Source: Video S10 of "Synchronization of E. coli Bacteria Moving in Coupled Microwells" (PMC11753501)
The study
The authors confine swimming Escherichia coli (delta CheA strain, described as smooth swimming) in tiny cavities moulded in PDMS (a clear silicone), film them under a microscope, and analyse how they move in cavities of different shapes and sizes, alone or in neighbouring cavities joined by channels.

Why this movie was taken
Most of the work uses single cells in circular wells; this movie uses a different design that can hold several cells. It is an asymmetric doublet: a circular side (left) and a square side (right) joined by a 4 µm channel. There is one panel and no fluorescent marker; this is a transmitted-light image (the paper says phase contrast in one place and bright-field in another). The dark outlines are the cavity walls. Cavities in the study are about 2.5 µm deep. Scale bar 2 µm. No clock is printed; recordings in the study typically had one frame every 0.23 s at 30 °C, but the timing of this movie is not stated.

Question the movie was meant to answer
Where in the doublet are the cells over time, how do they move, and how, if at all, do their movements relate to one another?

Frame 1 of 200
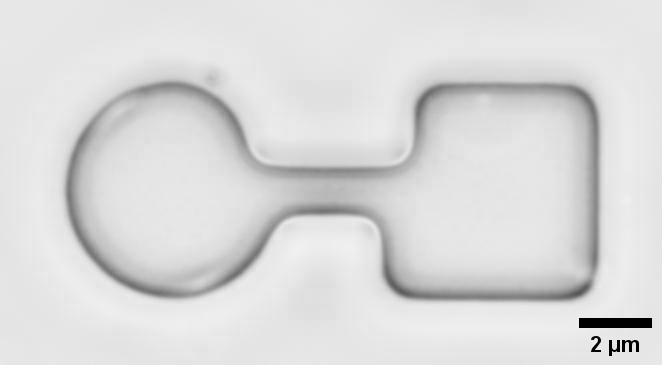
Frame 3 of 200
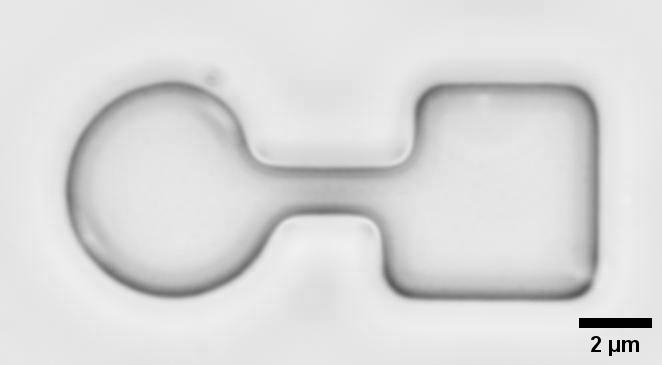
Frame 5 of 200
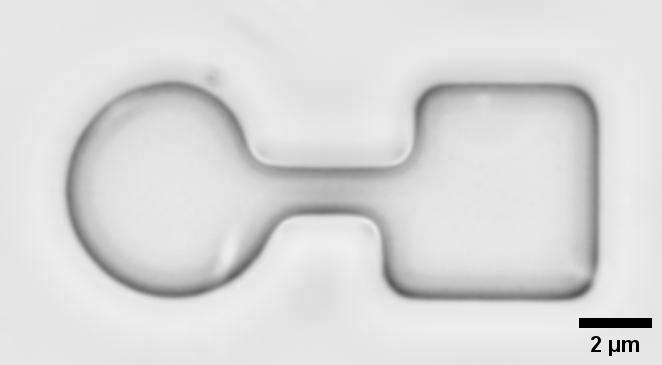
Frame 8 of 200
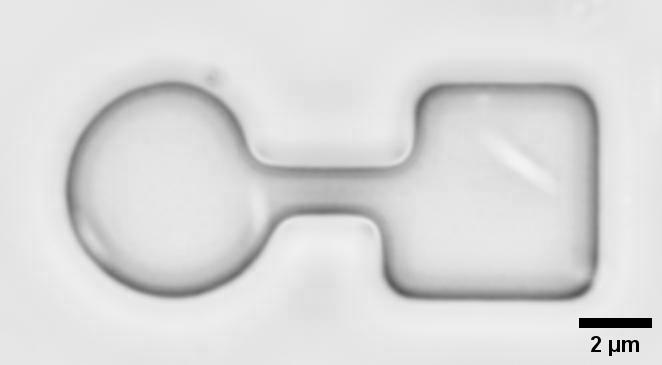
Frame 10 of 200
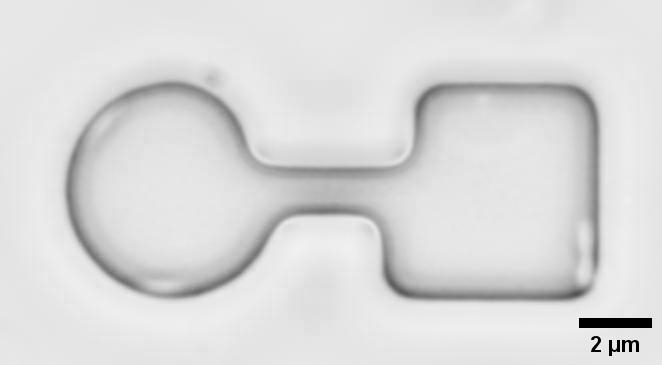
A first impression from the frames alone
Two independent circlers with unequal speeds become a persistent co-rotating train. Seen: the cells start about 160° apart. The rear cell averages about 43° per frame against 38° for the front cell, closes the gap by about frame 25, and both then average about 39° per frame for about 18 turns, mostly 40-46° apart. At the earlier speed difference the follower would have lapped the leader about twice. Inference: a bound state forms by capture. At about 2 µm centre spacing the follower probably swims inside the leader's unresolved flagellar bundle, so steric hindrance, bundle-body contact or flow could hold it. A pair without tumbling that locks its phase on a curved wall is not explained by wall-following alone.

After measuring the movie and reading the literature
Faster swimming bacterium stays behind a slower one
In one filmed pair, a bacterium circling the wall of a tiny round chamber catches a slower one within about 27 frames and then stays about 2 µm behind it, at the slower cell's pace, for some 18 laps; why it does not pass is not tested.

The cause of the lock is untested. Flagella are invisible, this is one pair with one capture, and no other opened movie held two wall-huggers in one small well.

What is seen: two smooth-swimming E. coli circle clockwise along the wall of the round chamber. I tracked both through frame 197, filling six frames by prediction. They begin 161° apart. For 24 frames the rear cell runs at 43.4° per frame and the front cell at 38.7°. The rear cell arrives by about frame 27; after that both average 39.2° per frame for some 18 laps, with a median gap of 43-44°, about 2.0 µm between centres. The first reader's numbers hold. The once-per-lap widening is the channel mouth.

Chance is unlikely: with the pair's own lap noise and equal mean speeds, 0.035% of 20,000 independent runs stay this close for 18 laps. The pair is not one long cell, since two bodies start far apart and are resolved throughout.

The follower's lap time rises from about 8.3 to 9.2 frames at arrival (3 laps before). The leader shows no clear step, but has only about two laps before capture. Below 127° the gap closes at about 5° per frame, down to about 50°. Both openings away from the mouth, 2 of 2, re-close at about the same rate. A faster cell blocked by a slower one would do this. Some results do not fit neatly: closing was slower above 127° and moved in jumps, gaps of 50-60° did not shrink on average (n = 4), and the bright bodies are 0.5-1 µm apart. Mild attraction and near-field flow therefore remain open. Contact with the leader's flagellar bundle is an inference.

Video 1 counts against a general rule: in 2 of 3 two-cell wells viewed, a wall-hugger overtakes a cell lying across the well, and in the third two cells run side by side. Blocking, if real, may need both cells in the wall lane. Cells in separate, unlinked wells run free.

The paper already calls this movie synchronous motion 'analogous to runners on a race track'. I found no measurement of it. Multi-cell wells were discarded and the plotted synchrony is between wells. What is left as new is modest: in this pair, synchrony within one well looks like queueing behind the slower leader, so it should not be assumed to be the hydrodynamic locking seen between wells. Labelled flagella, faster filming and many two-cell wells would decide.

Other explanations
1. Independent cells whose speeds became equal by chance: about 0.03. A null with the pair's own lap noise (CV 3.4%, uncorrelated laps, equal means) keeps 0.035% of 20,000 runs within 35-70° for 18 laps; with the early speed difference, 0%. Limit: the noise comes from the leader of this pair, mostly while coupled, and the authors chose the movie.

2. Long-range hydrodynamic (Adler-type) locking: about 0.12. For: the paper fits it to neighbouring wells; here lap times of the pair are correlated, as any coupling would give. Against: the lock sits at about one body length and no slowing is seen on approach. One approach, uneven, is weak evidence.

3. Real attraction or binding (entrained bundle, adhesion): about 0.15. For: openings re-closed 2 of 2, and closing was faster below 127°. Against: re-closing matches the follower's own excess speed, so attraction is not needed.

4. Two ends of one long cell, or a tracking swap: under 0.01. This error did occur in Video 1. In the main movie the cells start 161° apart and are two bodies at frames 199-200.

5. Aliasing or mouth geometry as the cause: under 0.02. An extra turn per frame is implausibly fast; the mouth explains only the spikes.

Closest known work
- PMC11753501 (opened; nearest). Same: this movie and the statement that several cells move synchronously in one round well. Left as new: the measured capture, the follower's slowing, the 2 µm gap, and the point that a queue would explain it.
- PMC7214458 (opened, keyword passages). Same: non-tumbling E. coli in narrow channels. Differs: bacteria not swimming alone were discarded.
- PMC10300678 (opened, keyword passages). Same: theory of swimmers meeting near walls, where for pushers near-field effects after collision decide. Differs: spherical squirmers, no flagella, no ring.
- PMC8112864 and PMC13078776 (search results only, not opened): collective motion in microwells, chemotaxis in lanes.
- Das & Lauga 2019, bound states near surfaces: seen only as a reference, not read.
Nine searches gave no measured head-to-tail capture of two wall-following bacteria; they cover only open titles and abstracts.

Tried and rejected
- Automatic search for two-cell wells in Video 1 (105 wells): most two-peak wells viewed first were two ends of one long cell, so its pair statistics were dropped.
- Three real two-cell wells viewed: a wall-hugger passes a slower cell lying across the well in 2 (about frames 14-16 and 36-38); in the third, two cells run side by side (frames 54-67). 'Cannot pass' is therefore not general.
- Video 7: 21.9 and 12.9° per frame, phase runs free. Video 8: 33.7 and 35.5, phase drifts with plateaus. Neither is a same-well test.
- Lap-time correlation of leader and follower: 0.70, 0.28, 0.50 and -0.58 at offsets -1, 0, 1 and 2. It depends on lap alignment and cannot tell contact from flow.
- Restoring change at gaps under 42° (+1.6 to +4.7° per frame): not used as proof of repulsion because localisation noise gives the same sign.

